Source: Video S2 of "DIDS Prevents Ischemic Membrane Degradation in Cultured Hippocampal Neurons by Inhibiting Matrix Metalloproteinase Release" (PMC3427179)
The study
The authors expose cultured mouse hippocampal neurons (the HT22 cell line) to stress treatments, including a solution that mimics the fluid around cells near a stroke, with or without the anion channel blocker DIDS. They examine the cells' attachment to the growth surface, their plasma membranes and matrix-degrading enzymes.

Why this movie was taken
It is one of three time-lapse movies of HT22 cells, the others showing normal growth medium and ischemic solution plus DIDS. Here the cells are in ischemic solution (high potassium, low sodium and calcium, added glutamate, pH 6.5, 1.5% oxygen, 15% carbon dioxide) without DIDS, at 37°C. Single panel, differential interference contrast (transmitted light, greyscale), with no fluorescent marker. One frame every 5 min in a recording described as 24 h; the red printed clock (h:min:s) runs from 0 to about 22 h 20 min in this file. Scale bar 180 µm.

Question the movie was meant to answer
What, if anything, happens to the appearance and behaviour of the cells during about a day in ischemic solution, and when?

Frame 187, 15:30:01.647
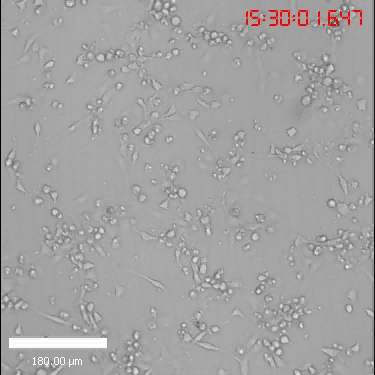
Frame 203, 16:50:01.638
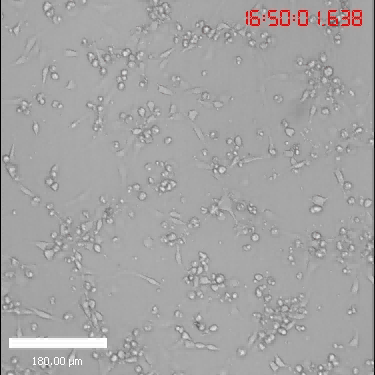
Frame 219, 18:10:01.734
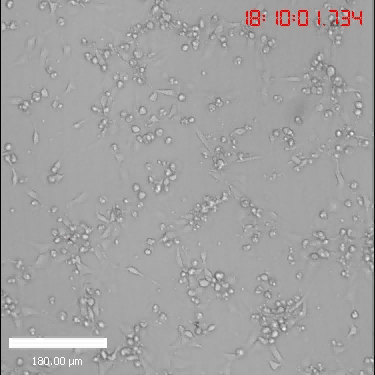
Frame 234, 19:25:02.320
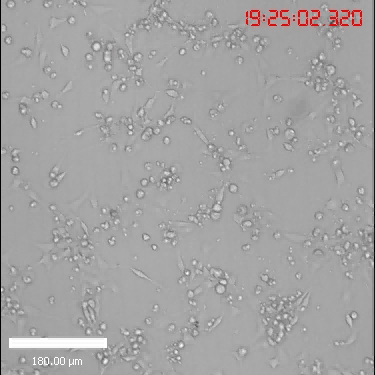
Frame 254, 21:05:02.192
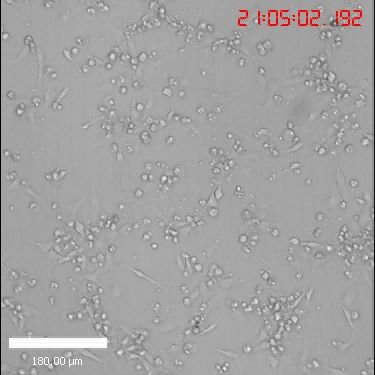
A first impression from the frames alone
An unusually large sphere breaks up into possibly more than two bodies, hinting at a polyploid, multipolar division. Seen: a very broad flat cell becomes a smooth sphere by 17:10, far larger than nearby round cells (by eye about 1.5 times their diameter, so several times their volume). It stays smooth to 18:00, becomes a beaded mass by 18:10, and two spheres plus a tapered cell lie there by 19:05. Established: polyploid cells round to large volumes and often divide multipolarly. Inference: this could be a polyploid cell made by an earlier failed division, possibly in the bath, splitting three ways. Osmotic swelling alone fits less well because the cell was already broad when flat and did not pale.

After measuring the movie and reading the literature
Unusually large round cell divides, probably into two
In stroke-like fluid, one very large flat cell rounds up and appears to divide, but the apparent third offspring traces back to a round neighbour already touching it, and two even larger cells round up and break apart in normal medium.

The tests that would settle ploidy and spindle type (chromatin, spindle poles, DNA content) cannot be run on this greyscale film, so those parts of the first reader's idea stay untested. The event is also a single cell.

The sphere itself is real. A thin broad cell appears at frames 200-203, pulls in, and is a smooth ball at 207-217. At R 5.2 px (about 19 µm diameter) it is the largest of 189 short smooth-sphere tracks, though only 1.3 times the diameter and about twice the volume of the 46 larger rounded cells in this bath. Doubled volume fits doubled DNA but does not show it.

At 218 the ball elongates and looks three-lobed; at 219-221 it is beaded; by 222-230 two round bodies and a tapered one are present. The reader's refutation test was whether the third body was a pre-existing neighbour. It probably was. A round, textured body touched the sphere throughout. Patch tracking carried it forward to the lower-left ball in 6 of 6 settings, and carried the ball back to the neighbour, never to the sphere, in 6 of 6. Its radius is unchanged, and it does not spread, unlike the two other bodies.

Some evidence goes the other way. The outlines touch at 219-220; correlations fall to 0.65 there; the other two bodies track back only weakly; the middle one is two-lobed at 222-225; and early volumes fit three bodies better than two, though the measure is poor because the products flatten quickly. A tripolar attempt with one furrow regressing therefore remains possible.

Comparisons make the event look ordinary. Of 44 other high-scoring rounded cells in this movie, about 21 read by eye as dividing in two, about 7 of them through a beaded stage; 1 respread undivided, the rest could not be scored, and no isolated three-way split was seen. Blebbing at the poles in anaphase is known. The normal-medium movie has two larger spheres, R 6.4 px, that also arise from broad flat cells and break into lobed masses, one of them resolving into two. Such giant cells therefore occur without ischemia, and nothing ties this one to the bath. An earlier large round cell beside the cluster respread undivided but could not be linked to it.

The source paper, in the text and figures examined, does not discuss divisions. Polyploid cells dividing in two or more after stress are known, nearest in PMC6721694. What is left as new is one large HT22 cell dividing late in an ischemic bath.

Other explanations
1. True three-way division with the lower ball as a daughter: about 6%. For: three-lobed look at 218-219; with early radii (2.6 and 2.4 px) two products hold only 0.22 of parent volume and adding the ball (R about 3.5) gives about 0.5, against a median of 0.52 (10-90%: 0.35-0.67) for 18 automatically paired events, at least one of them a non-division. Against: tracking 6 of 6 both ways; the upper product was already flattening, and the middle one later measures R 3.0-3.4.
2. Tripolar division with one furrow regressing (two daughters, one binucleate): about 8%. For: three-lobed at 218-219, middle body two-lobed at 222-225, single by 227. Against: blebbed daughters are common here.
3. Osmotic swelling or death blebbing: about 6%. Against: the sphere arises by retraction of a broad cell, its centre brightness stays at 183-191, the products spread and persist to the end.
Origin of the large cell (separate question): a large textured round cell (frames 116-140, R about 4.6) beside the same cluster respread undivided at 141-148. It could be the later cell after a failed mitosis, but a second cell flattened in the same place at 156-164 and contrast from 148 to 198 is too poor to link either.

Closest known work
Nearest: PMC6721694 (opened): heat-stressed human cancer cells become polyploid by slippage, cytokinesis failure or fusion, then divide in a bipolar or multipolar way; it quotes that about half of tetraploid RPE-1 cells divide in two. Same: time-lapse of polyploid cells dividing after stress. Differs: heat, cancer lines, many cells, spindle staining. Left as new: only one large HT22 cell dividing after 17 h in an ischemic bath, ploidy unmeasured.
PMC5355243 (opened): binucleated cells dividing in bipolar or tripolar fashion, and incomplete multipolar mitoses giving binucleated cells (rival 2). Differs: asbestos, human lines, FISH.
PMC9051212 (opened): hypoxia gives cytokinesis failure and polyploidy in Ewing sarcoma. Differs: 24-72 h at 0.1% O2, other cells.
PMC8065111 (opened): membrane blebbing at the poles in anaphase. Differs: no ischemic bath.
PMC9957731, PMC13325660: search abstracts only, not opened.
No paper on HT22 ploidy or multipolar division appeared in three HT22 searches.

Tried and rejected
Volume balance as a count of daughters: too crude; radii flatten within minutes, and pairing found only 18 of 46 events, one a non-division. Its early value goes against my reading. Neighbour moving into the left-hand body near (199,205): rejected, since in the settings shown that body traces back to its own position at 214. Back-tracing the flat cell to the aborted rounding at 116-148: lost in low contrast at 148-198. Duplicate or spliced frames: none.

